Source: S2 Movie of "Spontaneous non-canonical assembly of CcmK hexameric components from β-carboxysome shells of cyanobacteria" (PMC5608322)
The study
Β-carboxysomes are protein-shelled bacterial compartments used for CO2 fixation. The authors purify CcmK shell proteins, which form hexamers, and use atomic force microscopy (AFM) in liquid to see how they assemble side by side on a mica support.

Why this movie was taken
It is one of two high-speed AFM experiments on CcmK1. The other follows assembly from the beginning; this one looks at material already assembled. The protein is K1-TH: CcmK1 from Synechocystis sp. PCC6803, made in E. coli, with a cleavable C-terminal tetra-histidine tag. It sat on mica for 30 min before imaging, in 10 mM MES, 300 mM NaCl, pH 7. There are no cells and no fluorescence; the greyscale image is a scan of the surface by a probe, normally brighter where higher (grey scale not stated). Single panel, one frame every 10 s for about 20 min. The paper describes aligning the frames, which probably explains the black margins. No clock or scale bar; field size not stated.

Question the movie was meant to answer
How stable is an already assembled CcmK1 layer over time, and does stability differ between places in it?

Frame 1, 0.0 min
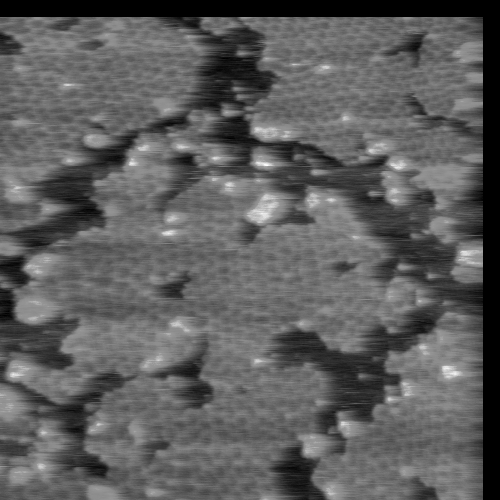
CcmK1 is a shell protein of the β-carboxysome, the compartment in which cyanobacteria concentrate CO2 around Rubisco. Six copies form a flat, disc-like hexamer with a central pore, and in crystals CcmK hexamers pack edge to edge, about 7 nm apart (PMC10109471), into the sheets thought to form the shell's facets. Here the purified hexamers have only mica, buffer and each other, so any turnover reflects protein-protein and protein-mica contacts, not cellular control.

After 30 min of adsorption, the protein has already assembled into extensive patches of similar height. Their regular pitted texture, clearest in the upper patches, is probably not single hexamers with their pores. The companion recording of this protein is described as forming polygonal mosaics, and the study's own simulation gives clusters of 15–20 hexamers with raised borders. Each pit framed by a ridge is therefore probably one such cupped cluster, although there is no scale bar to prove it. The patches have not merged: lower channels, presumably mica with little stable protein, separate them, and small vacancies interrupt their interiors. Taller bodies cluster along many borders and may be aggregates or stacked protein.

The experiment now asks whether this mosaic persists or exchanges parts. Protein at a ragged border or vacancy has fewer neighbours than protein inside, so edges should be the likeliest places for loss or addition; one frame cannot show either.

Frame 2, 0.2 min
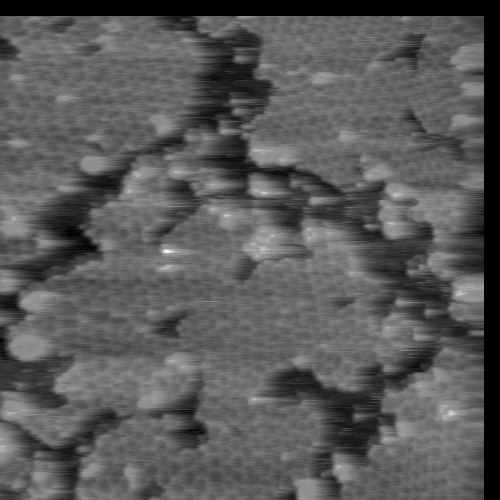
The CcmK1 mosaic holds together over these 10 s, with no clear loss or growth of a patch. The same ragged borders, channels and interior vacancies return in the same arrangement. Their displacement, which grows from about one lattice unit near the top of the scan to nearly three at the bottom, is stage drift stretching the image, not protein sliding or the sheet expanding.

The pitted pattern runs through the central and lower patches as well as the upper ones, fainter in this scan because probe tracking is poorer, so the same assembly extends through most of the layer. Each polygon inside a patch is walled in by several others as well as held by mica. Its hexamers probably must break several contacts to leave, which fits a quiet interior.

Possible exchange is confined to places with fewer contacts. A small vacancy in the central patch looks narrower, the gap beside the large tall body looks partly filled, and a small cluster stands out more against the right-hand channel border. Each could be protein arriving or changed probe tracking; only persistence would show real addition.

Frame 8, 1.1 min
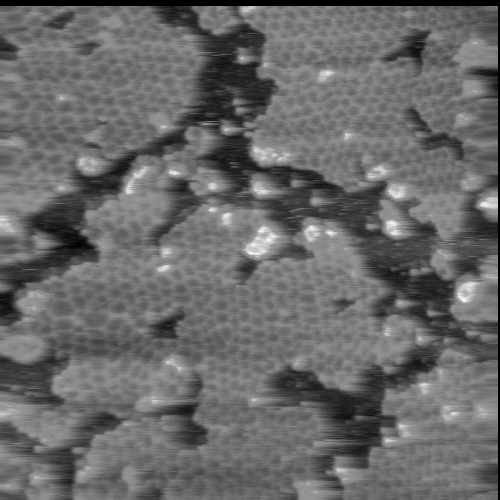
The CcmK1 mosaic keeps its plan over nearly a minute. The patches, the channels and even the notched outlines of the vacancies return frame after frame, with no clear advance or retreat of a border. Whole polygons are therefore not being lost and rebuilt; single hexamers could still be replaced in the same sites, which images of identical subunits cannot distinguish.

The honeycomb of pits and ridges now runs clearly through the patches and close to many borders. It sharpens abruptly in the last 10 s together with the tall bodies, so this is better probe tracking rather than protein becoming ordered. The narrowed central vacancy and partly filled gap suspected earlier are open again, so neither was lasting addition. The small cluster on the right-hand channel border persists without growing.

Vacancies that stay open suggest that free hexamers are scarce or that the sites fit them poorly. In the upper channel two small bodies lie close together, one nearer each end of the channel, and keep their sites. Fine streaks there could be protein moving loosely over mica, or probe noise.

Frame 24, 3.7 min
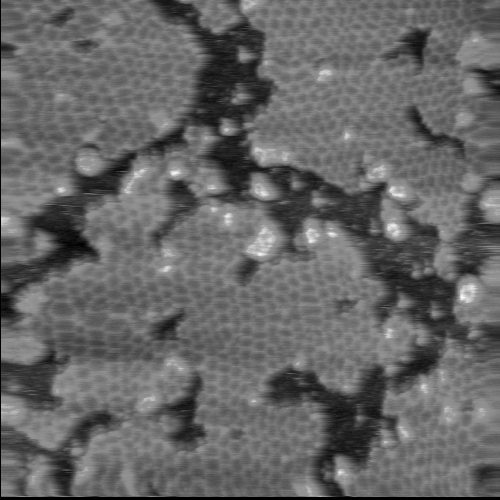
The CcmK1 mosaic stays essentially static for another two and a half minutes, and the change falls on loose protein in a channel. The borders facing the channels keep their outlines, and the slit-like and notched vacancies stay open, without lasting growth or filling. A small pit in the lower patch, about one polygon wide and deeper than its neighbours, is now sharp. It was already faintly there in the first scan, so it is an old defect and not protein just lost.

In the upper channel, the two small bodies change places relative to each other near 1.9 min: one shifts by about a lattice unit and comes to rest against the other, and they then remain as one compact islet. So some protein outside the sheet can move over mica, by itself or pushed by the probe, and can stick to other protein. It does not reach the nearby patch edge. The other small channel bodies keep their sites, probably pinned by mica. Weak mobility and poor fit of such bodies would help explain why the patches do not merge, as would a mismatch between their mosaics across a channel. Part of the earlier channel streaking was probably noise.

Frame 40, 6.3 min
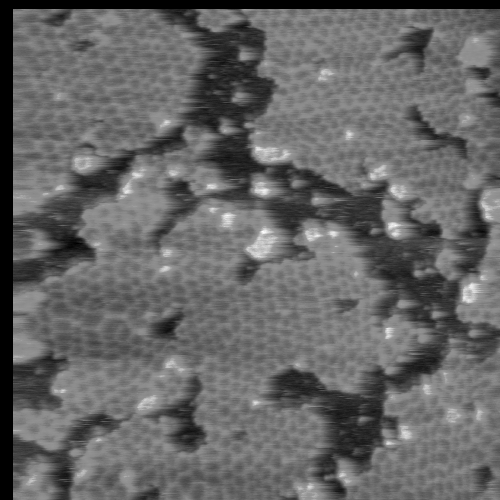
The assembled CcmK1 mosaic remains essentially fixed through another two and a half minutes of repeated probe contact, with no progressive erosion or growth at any border. The small pit in the lower patch is still there, no larger and not refilled, so it behaves as a lasting defect rather than the start of disassembly. The isolated channel bodies also stay in place, including the islet in the upper channel.

That pit is informative. Protein entering it should meet polygon walls on every side, making it among the best-supported empty sites here. It reads about half-way down to the channel floor, whereas ordinary pits are much shallower, so it may hold a remnant of protein or simply be too narrow for the probe. Its persistence, with quiet borders, suggests that few hexamers are being released or are free to bind, or that they cannot form the missing curved unit on their own: a trapped assembly more than visible turnover. The long slit in the upper right patch keeps its shape too, and could be a boundary between domains whose mosaics do not match.

The pits and channel edges look softer because probe tracking has worsened, not because packing has loosened.

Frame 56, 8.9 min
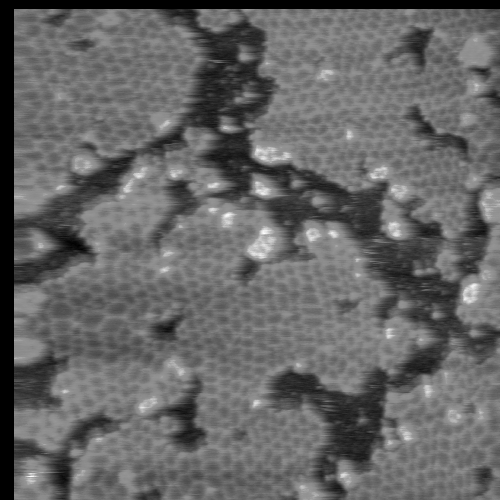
The continuous CcmK1 mosaic stays put, and what little change there is falls on protein outside it. Patch borders, the upper right slit and the small lower pit all return unchanged, once a spell of poor probe tracking that smeared the lattice clears. A sheet shedding or gaining protein would not come back with the same outlines.

In the upper channel, the compact islet loosens into two abutting bodies from about 7.0 min and stays that way through both poor and good scans. A speck beside a tall body on the central channel's border is gone from about 6.7 min, within this interval. Such protein has few lateral contacts, so it may move or leave by itself, or the probe may dislodge it. That qualifies my earlier view that channel bodies stay fixed.

The left part of the central patch has a coarser, slightly lower mesh, also present at 6.3 min. Its polygons cover about a third more area than those in the rest of the patch, so clusters there may hold more hexamers or curve less. They are not converting to the finer mosaic beside them.

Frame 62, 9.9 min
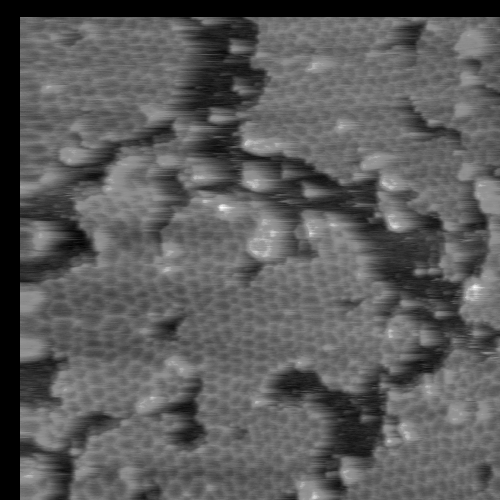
The CcmK1 sheet keeps its borders for another minute, and the only protein that looks restless is the pair of bodies in the upper channel. The smaller one swings away from its partner near 9.4 min, to lie about one and a half lattice units off on the side toward the channel mouth, is back against it within about 20 s, and cannot be separated from it in the last scan. The partner barely moves. This fits a weakly held cluster moving beside a pinned one, although the probe pushing it would look similar. The protein is being shifted rather than steadily lost.

Within the sheet, the upper right slit and small lower pit remain open, and the coarser mesh still borders the finer one without converting. Even with protein moving nearby, the channel edges gain no lasting rows, so any loose protein is too little or unsuited to extend the mosaic.

The drawn-out borders and faded tall bodies in the last scan are poor probe tracking, not disassembly.

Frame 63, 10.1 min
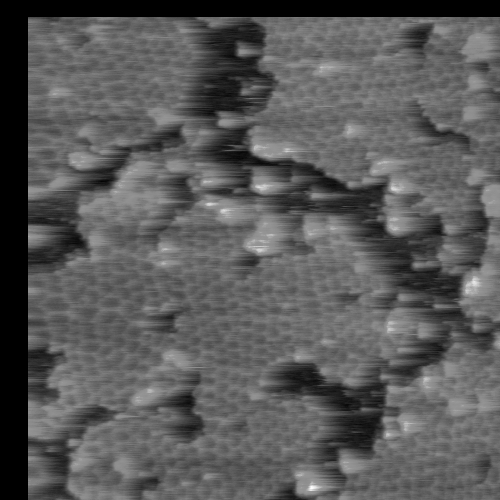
The CcmK1 layer shows no real assembly or loss over this interval of about 10 s. The patches keep their borders with the channels, and the upper right slit stays open. The coarser mesh in the left part of the central patch is still discernible beside the finer one, so neither arrangement is visibly taking over the other.

The vacancy at that junction looks shallower and more ragged, but poor probe tracking has also smeared the pits and tall bodies around it, so this is not evidence that protein has filled it. The small lower pit, though blurred, is still deeper than the polygons around it. The tall bodies at the left margin have mostly drifted out of view rather than detached.

The upper channel islet is streaky, and a second body seems to show again beside the pinned one, now on the side toward the neighbouring patch edge. That fits one anchored and one mobile cluster, although the blur adds little support for that reading.

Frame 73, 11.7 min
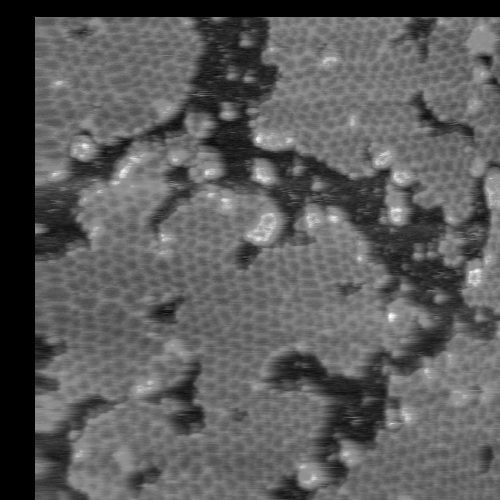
The CcmK1 mosaic again neither grows nor dissolves, while one small body in the upper channel travels. Near 10.4 min it lies beyond its pinned partner, close to the edge of the neighbouring patch; by 10.9 min it has passed round to the opposite side, moving about one lattice unit between scans, and from about 11.4 min the two sit apart at fixed sites. The bodies flanking them hold still, so this is protein moving over mica, not drift. It may be diffusing or pushed by the probe. Although it came close to the patch edge, it did not join it, so unassembled protein can be mobile and still fail to add, perhaps because it does not match the curved edge.

The abrupt sharpening of all borders late in the interval is better probe tracking. It shows that the vacancy where coarse and fine meshes meet is open and the small lower pit unfilled. The coarse mesh also keeps its place, which suggests a stable alternative arrangement rather than an intermediate on the way to the finer one.

The two settled particles are each no wider than one polygon of the sheet, so each is probably a small cluster or less. Similar particles now resolve elsewhere in the channels.

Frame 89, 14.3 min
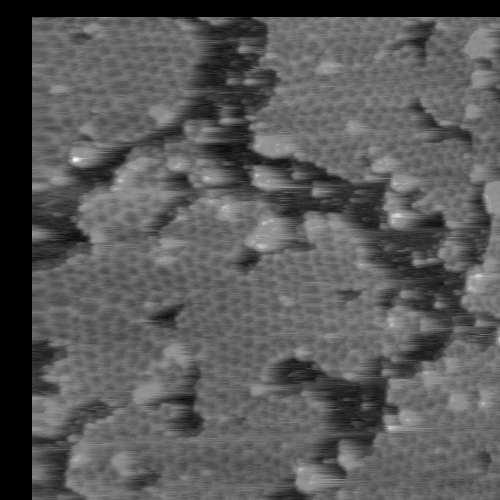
The CcmK1 mosaic stays locked in place for another two and a half minutes, and now even its smallest neighbours have stopped moving. The two particles in the upper channel keep their sites and spacing in every scan, neither merging nor joining the nearby patch edge. The one that wandered before about 11.4 min has therefore been caught, probably by a stickier spot on the mica, so attachment to the support can switch loose protein from mobile to fixed. A fixed particle cannot reach a site on the patch edge, which would keep assembly trapped.

Inside the sheet, the upper right slit, the cleft in the upper central patch and the vacancy between coarse and fine meshes remain open, and neither mesh advances. The small lower pit softens as the scans degrade but stays deeper than the polygons around it. The late streaks trailing from tall bodies and borders are the probe losing contact, not protein leaving.

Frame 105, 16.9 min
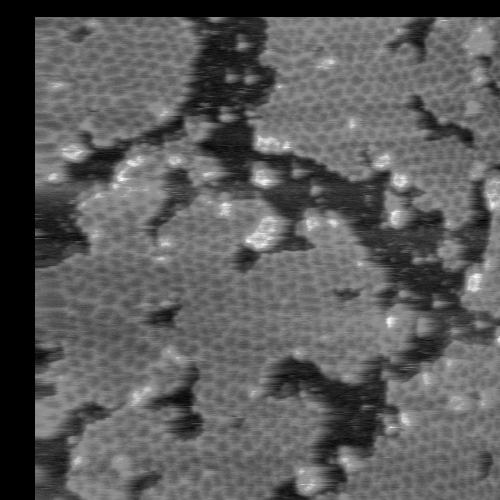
The CcmK1 mosaic shows no assembly or loss over another two and a half minutes, now with better evidence because probe tracking recovers early and the polygons stay resolved. The vacancies, slit and cleft return open, and the small lower pit is still unfilled. The two upper channel particles keep their sites and spacing.

In the right-hand channel, a small island resolves as a rosette, a ring of lobes around one pit, and holds its shape. It is probably a lone unit of the mosaic with its own raised rim, which suggests that such a unit can be stable without neighbours. That it neither dissolves nor grows again suggests that mica pins it and little protein is free to join. Short streaks still change over the channel floor while the sheet is sharp, so some protein may be moving loosely, though noise remains possible.

The cleaner scans also help with the coarse mesh. In the upper left patch the polygons are widened only along the scan lines, as a scan distortion would do, but in the coarse region they are also taller than those in the same rows of the central patch. Some of the coarseness is therefore probably a real difference in the mosaic.

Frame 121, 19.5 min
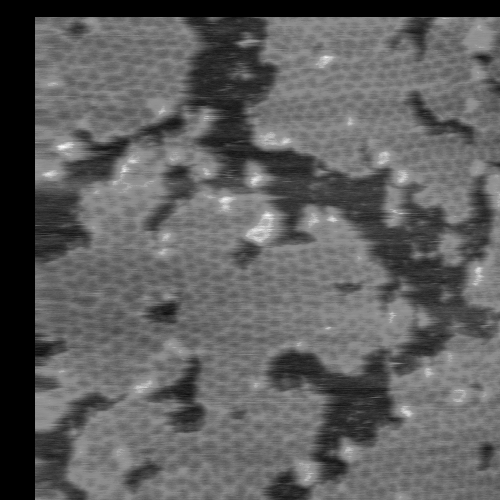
The small and tall bodies outside the CcmK1 mosaic start to give way, while the mosaic itself holds. Near 18.2 min the lower lobe of a body on the lower channel's border breaks into streaks, and it is missing from every later scan here. Near 19.0 min the compact body at the mouth of the upper channel is drawn into an oblique streak toward the patch on its left. From the next scan its site is empty and that patch's border carries a new lobe, so the body was probably dragged across and stuck there. Small particles beyond the central tall body fade in the same minute, that tall body narrows and shifts sideways, and the lower end of the tall body bordering the right-hand channel becomes streaked. The two upper channel particles become ragged; the rosette is frayed but in place.

Bodies that streak or shift as they go were probably moved or detached by the probe, so this need not be spontaneous dissociation. Mica does not hold such protein as firmly as its long rest suggested.

Under the same scanning, patch borders, slit, vacancies and small lower pit persist. Combined contacts between polygons and with mica probably stabilise the mosaic. Apart from the stuck lobe, the freed protein adds no visible rows to nearby edges.

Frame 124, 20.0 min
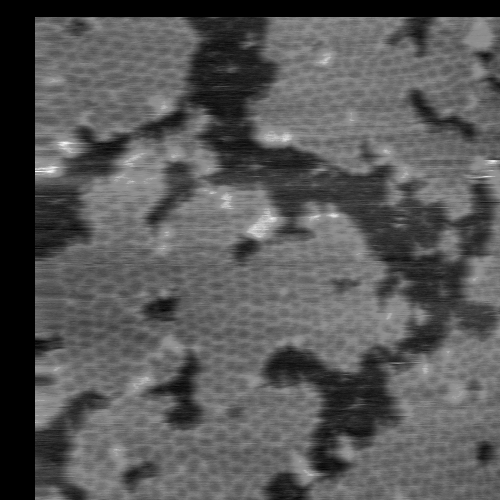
Protein outside the CcmK1 mosaic keeps giving way, and the tall bodies on its borders now do too. The tall body in the central channel is still compact at first, then becomes streaks in the scan where a bright line crosses the image at its level, and is absent from the last scan. The tall lower end of the body bordering the right-hand channel streaks and is then gone, leaving a stub and specks over the channel floor. It stood about twice as high as the sheet, so this is loss of raised protein and not of the mosaic itself. A bright body on the lower channel's border also disappears and, in the upper channel, one of the two small particles is gone and the other is a faint speck. Streaking before loss again points to the probe dragging off protein with few lateral neighbours, though each final loss rests on one or two scans. Several remaining tall bodies look lower, but poorer tracking could contribute.

The broad patch borders, upper right slit, vacancies and small lower pit persist, with no lasting new rows, and the rosette is blurred but still there. Stability therefore seems to depend on position: protein packed into the mosaic resists the same scanning, probably through combined lateral and mica contacts.

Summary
CcmK1 hexamers have assembled on mica into extensive patches whose surface is a honeycomb of pits and ridges. The cells vary in size and in number of neighbours, many having five instead of six, so each is probably a cupped cluster of hexamers in a polygonal mosaic rather than a single hexamer. At 0.0 min the patches already have vacancies inside, channels between them and taller bodies along many borders. Through 16.9 min the mosaic neither grows nor dissolves: its polygons, broad borders, upper right slit and interior vacancies keep returning, and a small lower pit, faintly present from the first scan, stays unfilled. Apparent softening, as at 9.9 min, reflects poor probe tracking.

Protein outside the mosaic is less settled. Two small bodies in the upper channel come together near 1.9 min and loosen from about 7.0 min; one then wanders round the other until both become fixed near 11.4 min. From about 18.2 min, isolated and tall bodies streak and then shift or disappear, and one is apparently dragged across the upper channel onto a patch border. The streaking suggests that the probe pulls off weakly held protein.

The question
An assembled CcmK1 layer keeps its architecture for about 20 min, and its stability depends on place. The mosaic interior and broad borders are most stable; small channel particles and raised bodies are least stable. Comparing 0.0, 3.7 and 14.3 min shows the persistence, down to the same individual polygons from about 1 min onward. Comparing 14.3 with 20.0 min shows the selective late loss while the slit, vacancies and lower pit remain.

The movie answers only partly. It excludes wholesale replacement or rearrangement of polygons, but not exchange of identical hexamers inside them. Other shell hexamers change visibly within seconds in their sheets (PMC6372710), so this mosaic looks unusually static, though the proteins and conditions differ. Scanning force and spontaneous dissociation are not separated, some last losses rest on one or two scans, and a changed probe could make gaps look wider and bodies smaller.

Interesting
1. Vacancies go unrepaired although incoming protein should regain many neighbours. Free hexamers may be scarce, or a gap the size of a polygon may need a whole curved cluster to fill it. I am confident that they persist, less so why. Adding fresh or labelled CcmK1 during imaging would test whether they can fill.

2. A small mobile body came near a patch edge around 10.4 min without joining it, then stuck to the mica. Mobility alone is therefore not enough for growth. The movement is clear; whether it was diffusion or pushing by the probe is not. Lower force and a changed scan direction would separate these, and scanning a fresh area of the same age would show whether the late losses are probe damage.

3. The left part of the central patch has polygons about a third larger in area than the rest. Scan stretching explains part of this, but they are larger across the scan lines too, so a real difference in cluster size or curvature is likely. I hold this with moderate confidence. Rotating the scan and resolving single hexamers within the polygons would test it, and would test the mosaic reading itself.

